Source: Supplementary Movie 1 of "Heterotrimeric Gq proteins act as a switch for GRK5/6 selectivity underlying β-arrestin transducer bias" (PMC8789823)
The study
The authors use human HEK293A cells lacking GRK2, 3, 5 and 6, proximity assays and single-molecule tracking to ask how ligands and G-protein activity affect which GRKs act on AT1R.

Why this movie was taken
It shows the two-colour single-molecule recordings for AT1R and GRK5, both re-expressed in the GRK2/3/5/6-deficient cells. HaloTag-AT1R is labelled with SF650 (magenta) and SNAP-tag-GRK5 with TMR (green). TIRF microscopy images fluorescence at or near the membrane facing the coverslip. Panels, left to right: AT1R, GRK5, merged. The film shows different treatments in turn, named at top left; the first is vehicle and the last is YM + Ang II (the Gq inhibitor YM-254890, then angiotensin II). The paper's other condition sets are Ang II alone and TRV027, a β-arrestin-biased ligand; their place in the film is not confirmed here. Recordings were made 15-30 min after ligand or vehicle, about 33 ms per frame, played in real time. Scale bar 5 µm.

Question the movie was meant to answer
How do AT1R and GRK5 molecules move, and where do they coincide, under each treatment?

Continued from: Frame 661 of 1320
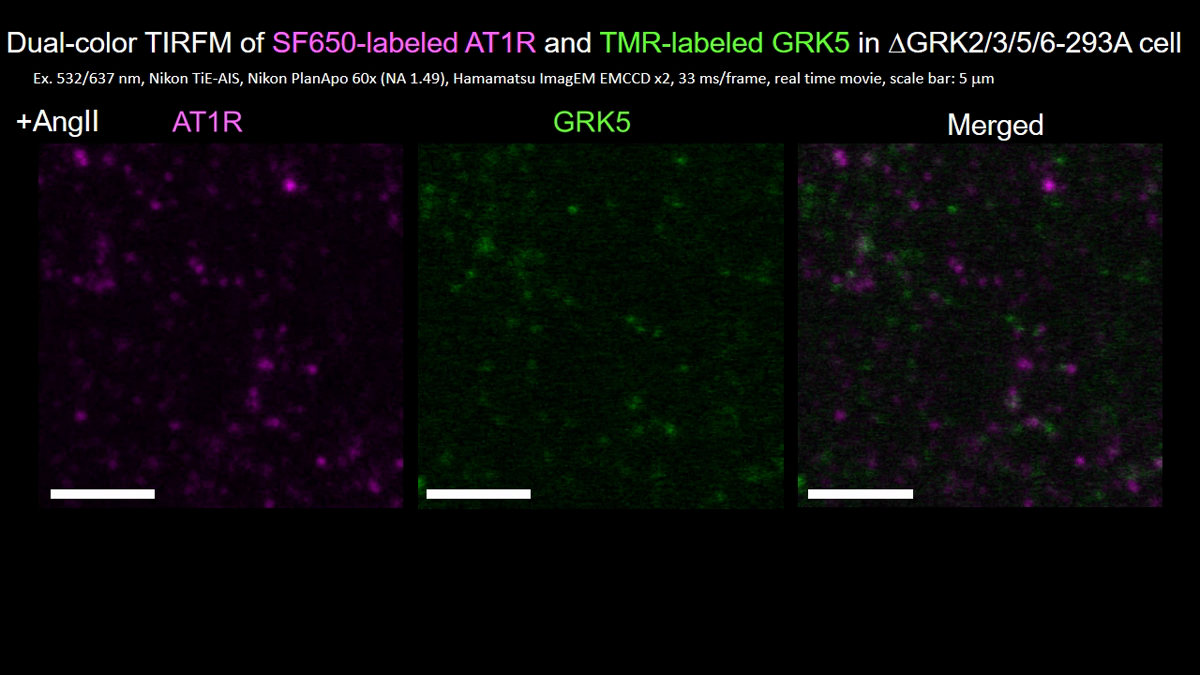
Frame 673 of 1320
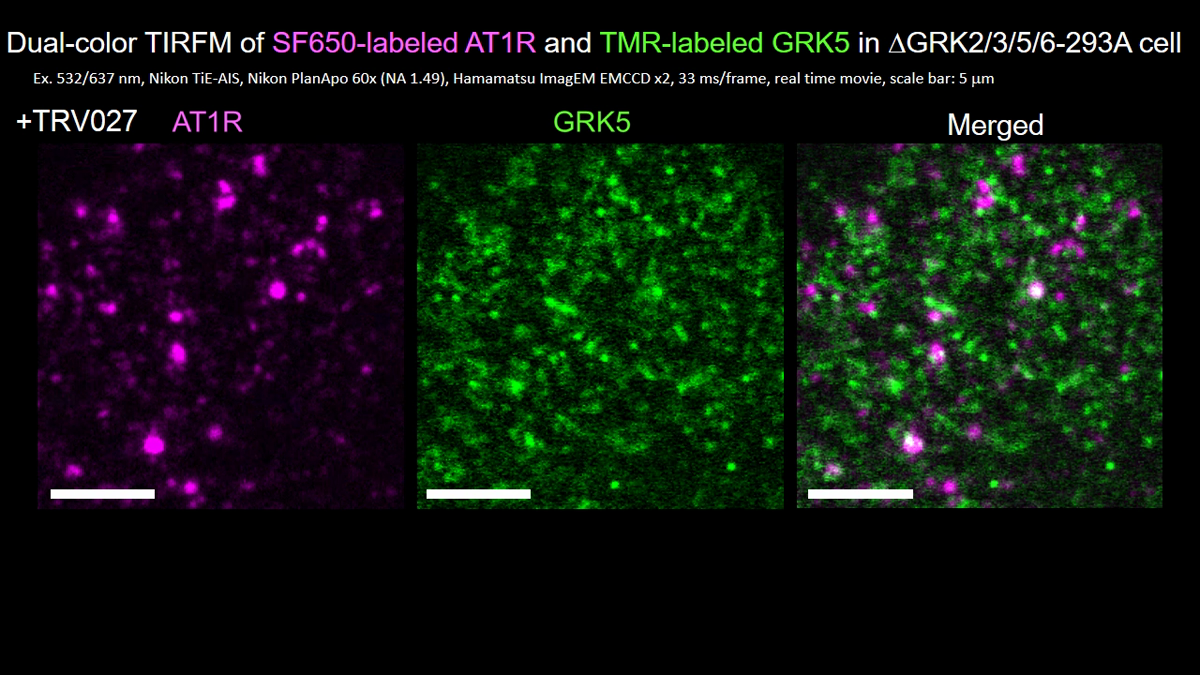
The film moves to another cell, now 15-30 min into TRV027, so the change is between treatments rather than a response unfolding. TRV027 stabilizes AT1R conformations that recruit β-arrestin with little Gq activation. AT1R is nonetheless gathered into bright, compact assemblies among sparse dim puncta, suggesting that strong Gq signalling is not needed for such clustering. The ligand may not suffice alone: in the companion recording with GRK2 in place of GRK5, TRV027-treated AT1R stays as dim, scattered, mobile puncta, so clustering may need a kinase that works without Gq. The assemblies are probably coated pits or endosomes near the membrane, although vehicle also had a few large ones.

GRK5 densely covers the adherent membrane as spots, short streaks and haze. In other work, angiotensin II drives GRK5 off the myocyte membrane through Ca²⁺/calmodulin [PMC3589474]; weak Gq activation could spare it here, but expression differences and fresh, unbleached dye could also explain its abundance. GRK5 overlaps two of the largest AT1R assemblies strongly and a third partly, whereas other receptor groups have it only alongside. That fits GRK5 docking on TRV027-bound receptors, but dense GRK5 makes chance overlap likely; dwell time must decide.

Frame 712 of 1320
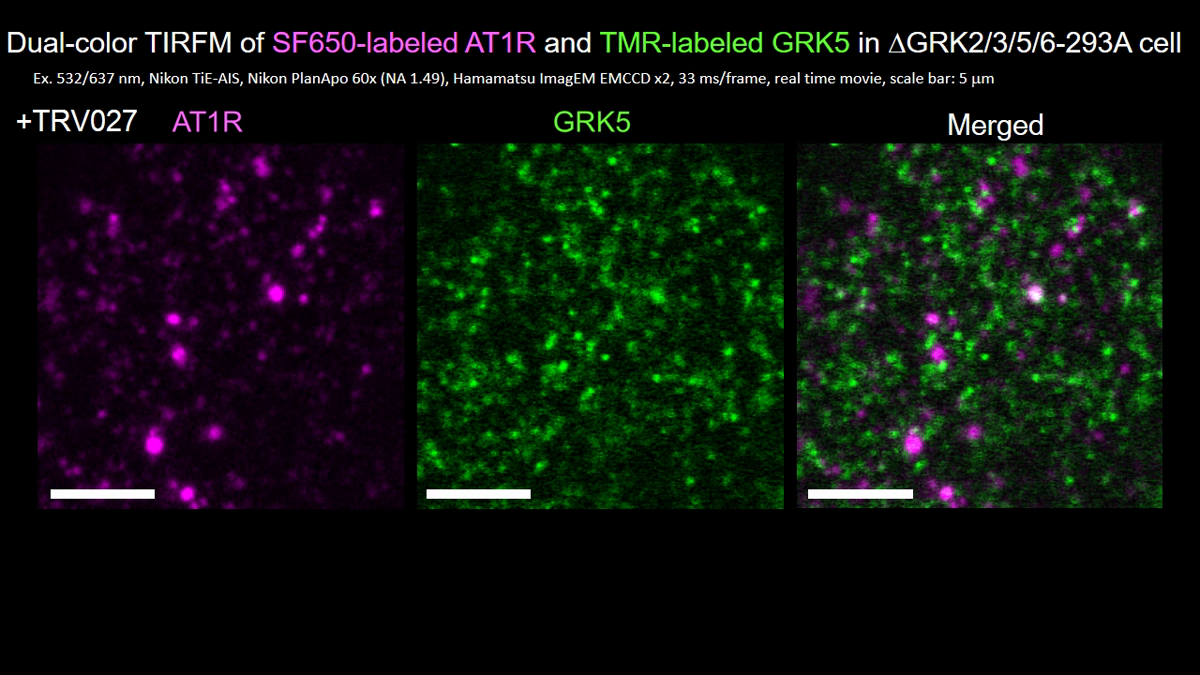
GRK5 passes the dwell test at one TRV027-bound receptor assembly: it stays on the large upper AT1R cluster at every sampled moment over about 1.3 s, while most GRK5 around it rearranges within 0.2 s. That persistence makes chance overlap unlikely there. The GRK5 patch spreads at about 0.4 s and then compacts again, so several kinases are probably coming and going on a receptor-rich site, perhaps a coated pit or endosome, rather than one molecule staying bound.

Occupancy is not uniform. The equally bright lower assembly and the partly overlapped one above it lose most of their GRK5 by the end while their AT1R remains, so receptor clustering alone does not hold the kinase. GRK5 also appears on a receptor punctum near the upper right after about 0.6 s and largely stays.

Arrest still occurs elsewhere: at least one compact, steady GRK5 spot holds its place for the whole 1.3 s with no AT1R beneath it, so stillness alone does not show docking. Meanwhile an upper receptor pair dims and loosens, through dispersal, inward movement or bleaching.

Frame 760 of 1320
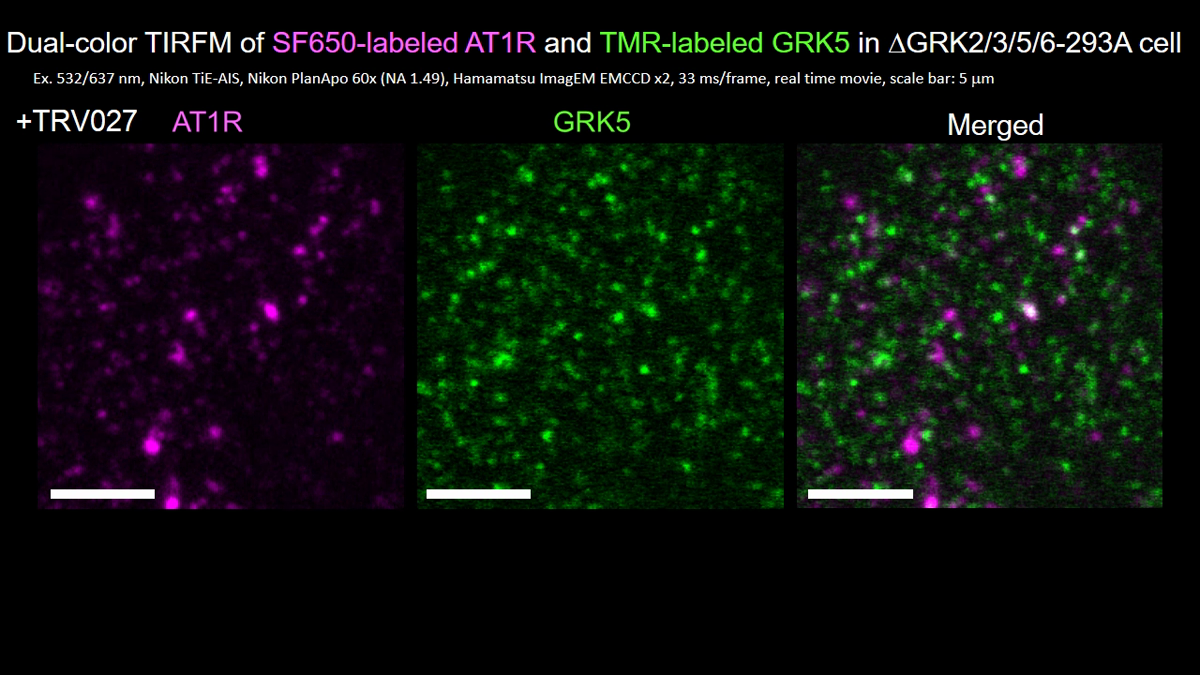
GRK5 and AT1R now travel together, which is the joint movement earlier notes lacked. The large upper TRV027-bound receptor assembly shifts about 0.8 µm, mostly in under a second, and its GRK5 patch lengthens and moves with it, then compacts at the new site. Neighbouring assemblies stay put, so this is not cell or stage drift. A vesicle or endosome just under the membrane, probably moved by motors, would explain that speed better than a fixed coated pit, which weakens my earlier pit suggestion. Shared carriage shows both proteins are on one structure, but not that they bind directly.

Another AT1R assembly, to one side, moves a similar distance with little GRK5, and the brightest lower one stays in place with only brief overlap, so neither mobility nor clustering ensures kinase. GRK5 also gathers for about a second around a dim upper receptor group, then thins. It is lost from the far upper-right receptor punctum, but one compact GRK5 spot holds all through at the edge of a neighbouring receptor pair. The lone GRK5 spot without AT1R also stays fixed for the whole interval, now about 2.9 s in all.

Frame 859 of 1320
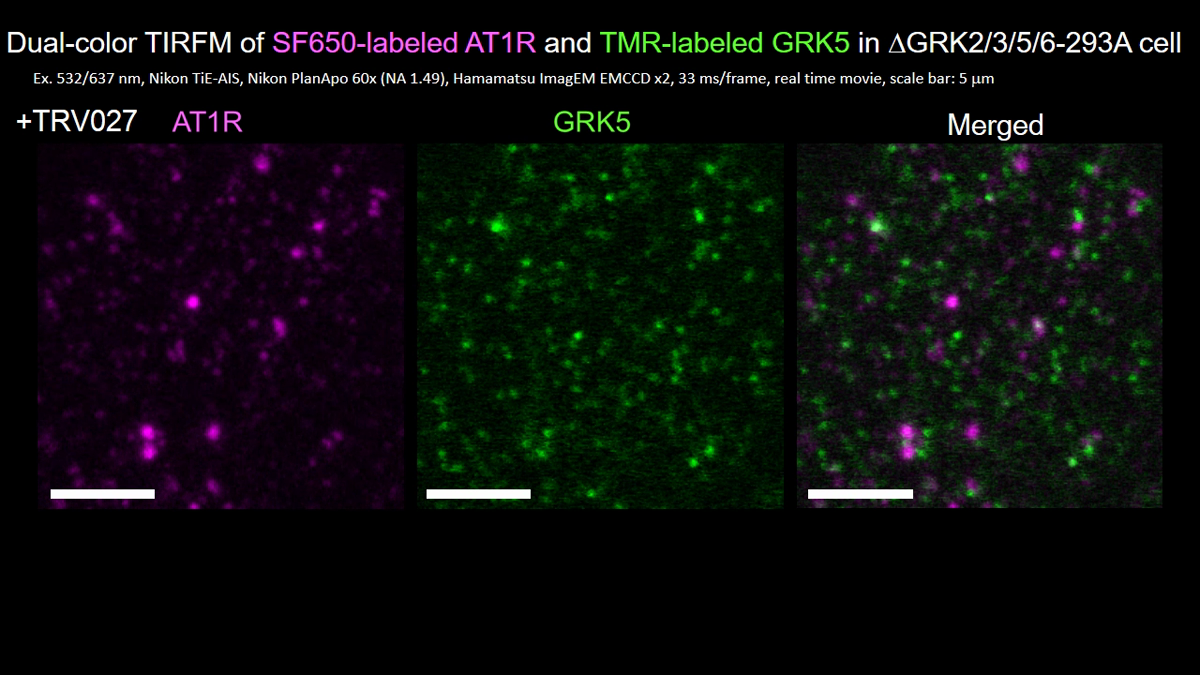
GRK5 stays with the moving TRV027-bound AT1R assembly for roughly 2 s more, strengthening the case for shared carriage. The assembly holds still for nearly 2 s, then shifts about 0.7 µm within 0.8 s; its GRK5 patch follows the first part of this step and fades just before the receptors dim. The vesicle or endosome is probably sinking partly out of the TIRF layer, but because GRK5 drops first, kinase release or bleaching probably adds to the loss.

GRK5 meanwhile builds up on a dim upper-left receptor group, hazy from about mid-interval and compact by the end, so kinase loading does not scale with receptor brightness. At the edge of an upper-right receptor pair, a compact GRK5 spot keeps its place for about 2.5 s more and then is lost, a stay of over 4 s. The brightest lower assembly becomes two similar AT1R spots as a faint neighbour strengthens, by fission or arrival of another carrier, and gets only brief GRK5 overlap.

The lone fixed GRK5 spot still holds for all 3.3 s, well away from visible receptor clusters, so dwell time alone cannot prove docking. GRK5 thins overall, probably through bleaching.

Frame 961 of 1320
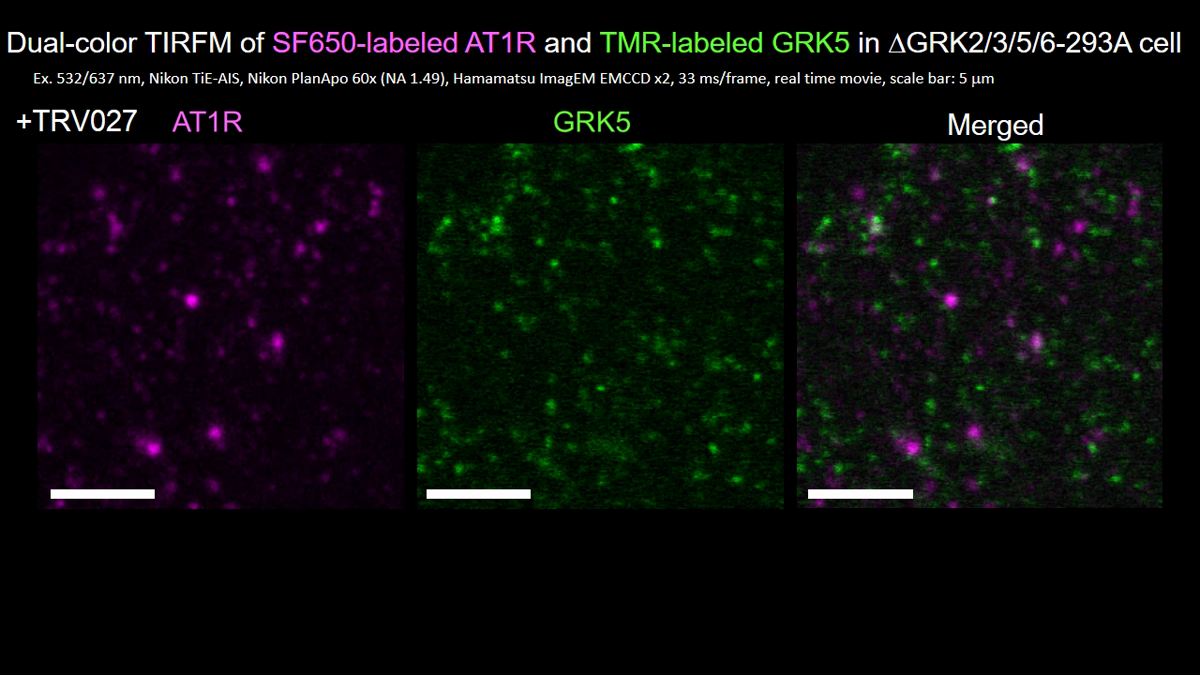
GRK5 and AT1R may share a moving structure again, which supports the shared-carriage reading, though less strongly. Over the 3.0 s of motion here, a TRV027-bound assembly to one side of the field's centre, the carrier I followed, slides about 0.8 µm, mostly within 1.3 s or so in the second half. Faint GRK5 overlaps it before, during and after the step, at about a third of its earlier level, while the bright central AT1R assembly stays put with little kinase. The carrier has therefore not sunk out of reach, and some GRK5 is probably held there or replenished.

On the dim upper-left receptor group, GRK5 persists throughout but breaks from one compact patch into several spots, only some over visible AT1R. This suggests a shared domain or vesicle cluster dispersing rather than one stable complex.

The lower AT1R pair resolves to one dominant spot without sustained GRK5, by merging or loss of a partner from the TIRF layer. The lone fixed GRK5 spot stays about 2.5 s more, then vanishes in one or two sampled moments. It had held its place and brightness for about 8.7 s since the recording began, without lasting AT1R. Single-step loss fits bleaching or release of one molecule, so the longest arrest in this cell was not on a receptor assembly.

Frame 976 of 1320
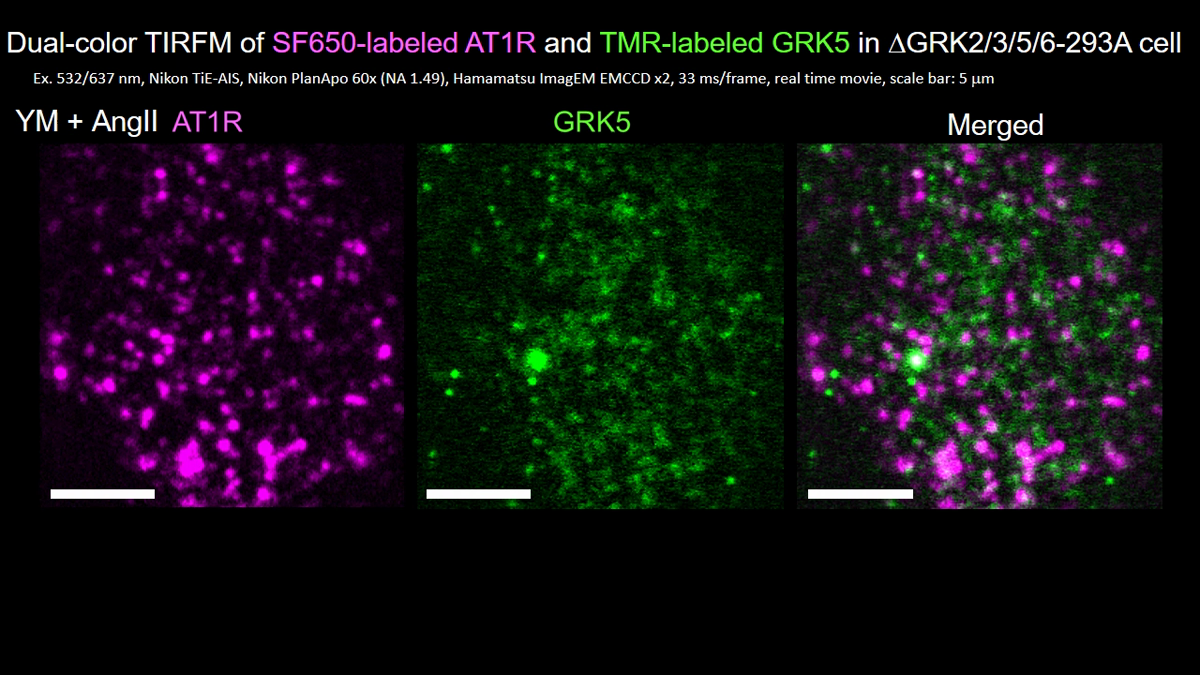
The film moves to another cell, 15-30 min after Ang II with Gq blocked by YM-254890, so this is a change of treatment rather than a response unfolding. AT1R fills the adherent membrane with bright puncta, some merged into large or branched assemblies toward the lower part of the cell. Agonist-exposed receptors therefore appear clustered despite the Gq block, as with TRV027, although higher expression in this cell could contribute.

GRK5 remains at the membrane as haze and small spots. Without Gq-driven PIP2 loss and Ca²⁺/calmodulin, its lipid anchoring should be spared, but this single view cannot show that. One GRK5 body, far too bright for a single molecule, overlaps AT1R signal; a vesicle, kinase aggregate or trapped dye could explain it. The largest receptor assemblies carry faint GRK5 signal, and many others show no distinct kinase spot. Dwell and joint movement must separate docking from chance overlap at this receptor density.

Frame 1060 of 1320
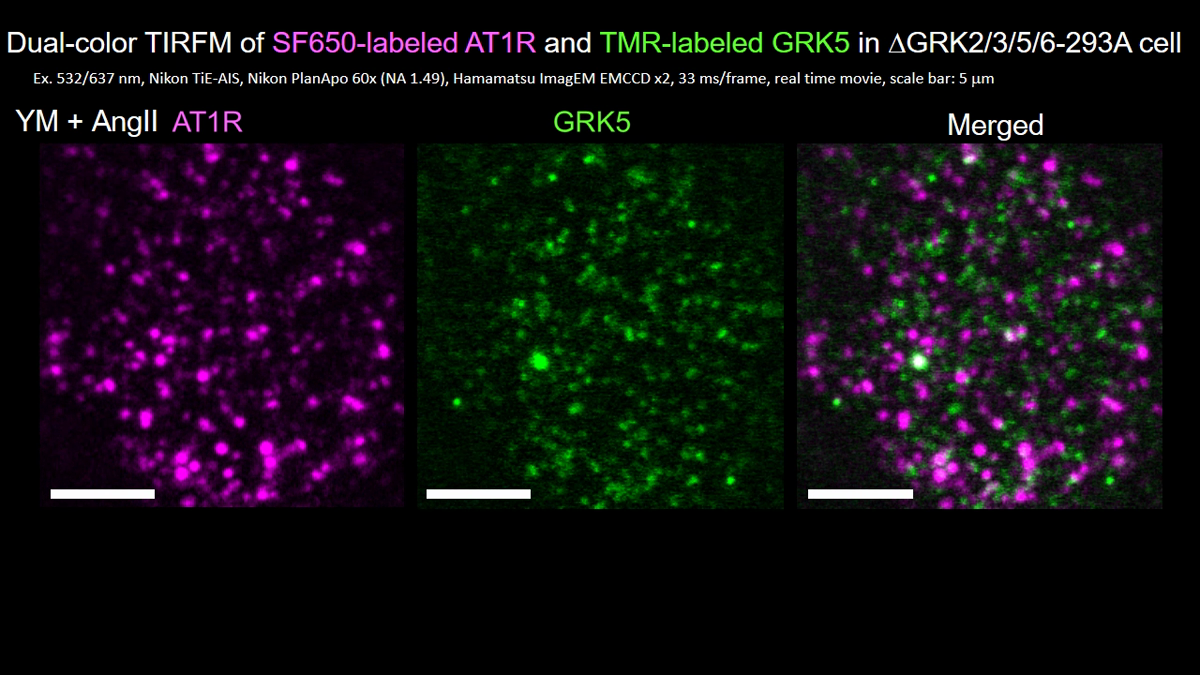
GRK5 lingers at AT1R with Gq blocked. Kinase signal holds at a central receptor pair, mainly on its brighter member, for the whole 2 s of motion here, while most GRK5 around it rearranges between sampled moments. It changes shape and strength from moment to moment, so several kinases, or one moving within the pair, probably share the site. This fits docking on Ang II-bound receptors, though trapping in a shared domain remains possible, and I see no clear joint movement. The first 0.7 s or so is a held image, so it says nothing about arrest.

The very bright GRK5 body stays put over AT1R, turns irregular midway and compacts again, while its small satellite is lost. Its survival despite bleaching favours a many-molecule vesicle or aggregate.

The merged AT1R assemblies in the lower part of the cell loosen into separate puncta, suggesting neighbouring pits or vesicles rather than single large clusters, with dispersal and bleaching both contributing. They carry only intermittent GRK5. Mobile GRK5 changes from haze to sparser, distinct spots, probably mainly as bleaching lowers its density, so chance overlap should decline too.

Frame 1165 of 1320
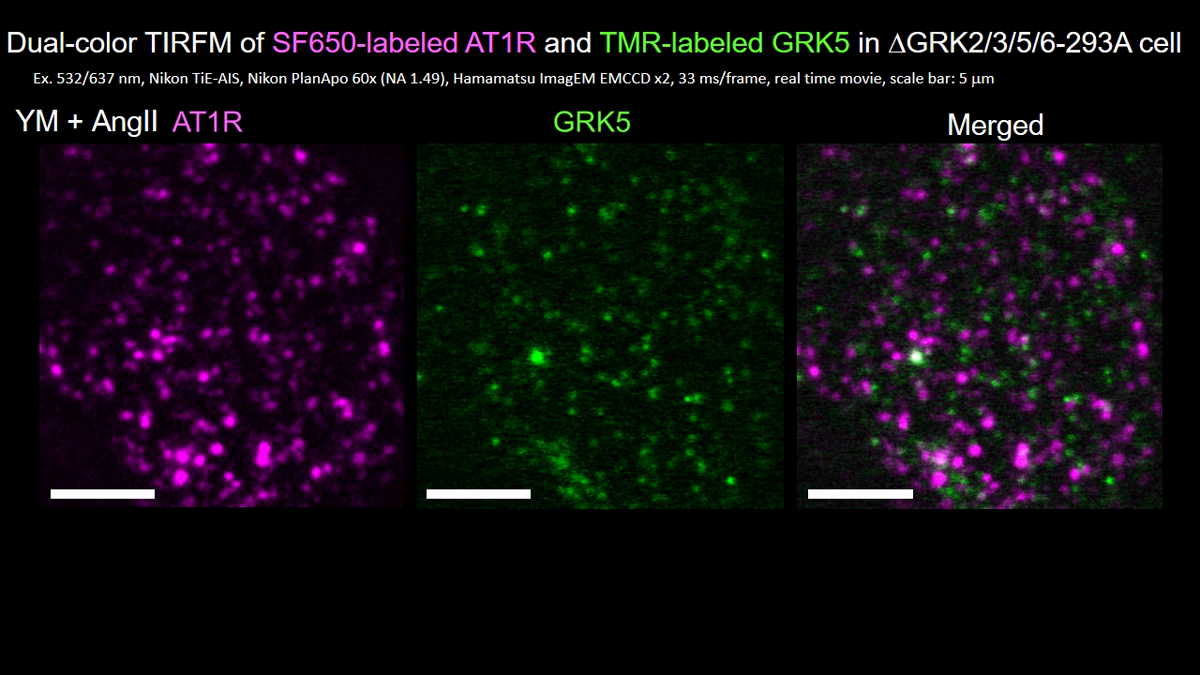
GRK5 lets go of the central receptor pair with Gq blocked: it is still there for roughly the first 1.6 s of this 3.5 s interval, then is gone by the next sampled moment and only faint, fluctuating signal follows, while AT1R remains. Adding the earlier dwell, the pair carried kinase without a break for about 3.6 s, as one long visit or overlapping shorter ones, ended by release or bleaching.

GRK5 then gathers elsewhere. Within the last 0.6 s or so a hazy patch rises over AT1R assemblies in the lower part of the cell that were already present. Because it is broad and extends beyond the receptors, membrane or vesicles approaching the glass could explain it as well as recruitment.

The very bright GRK5 body creeps about 0.4 µm in the second half, and its AT1R signal moves with it step for step while neighbouring receptors do not. This favours a vesicle over glass-stuck dye, though not direct binding. Two other GRK5 spots, one near the lower cell edge, hold still without obvious AT1R, so arrest alone remains weak evidence of docking.

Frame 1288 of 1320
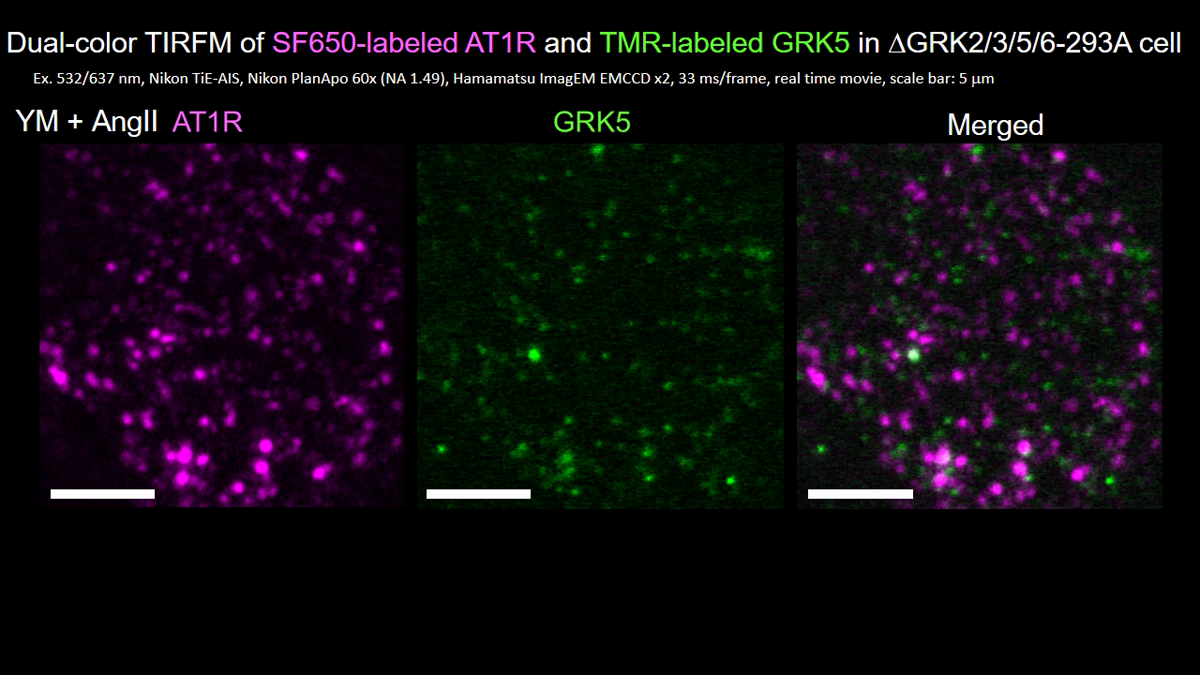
GRK5 visits to AT1R assemblies remain transient and recurrent with Gq blocked. Over the 3.6 s of motion left before the final held image, the GRK5 haze over the lower receptor group clears within about 1.3 s, and kinase reappears there near the end as more compact spots. The AT1R assemblies persist throughout. Repeated loading of a receptor-rich pit or vesicle cluster fits, although membrane moving in and out of the TIRF layer could mimic it. Another hazy GRK5 patch forms for about a second over receptors to the left of the very bright body, then disperses.

That body moves about 0.3 µm one way within half a second, then drifts back past its starting point by the end, and its AT1R signal repeats both moves. It looks like a tethered vesicle rather than a directed carrier.

AT1R assemblies also rearrange: the lower merged pair separates into two spots, and a partner strengthens beside the left-edge cluster, by local movement or arrival.

One GRK5 spot near the lower edge stays fixed throughout without obvious AT1R, as it has for the whole 9 s recording, and a new one appears outside the cell margin, so arrest alone still cannot prove docking.

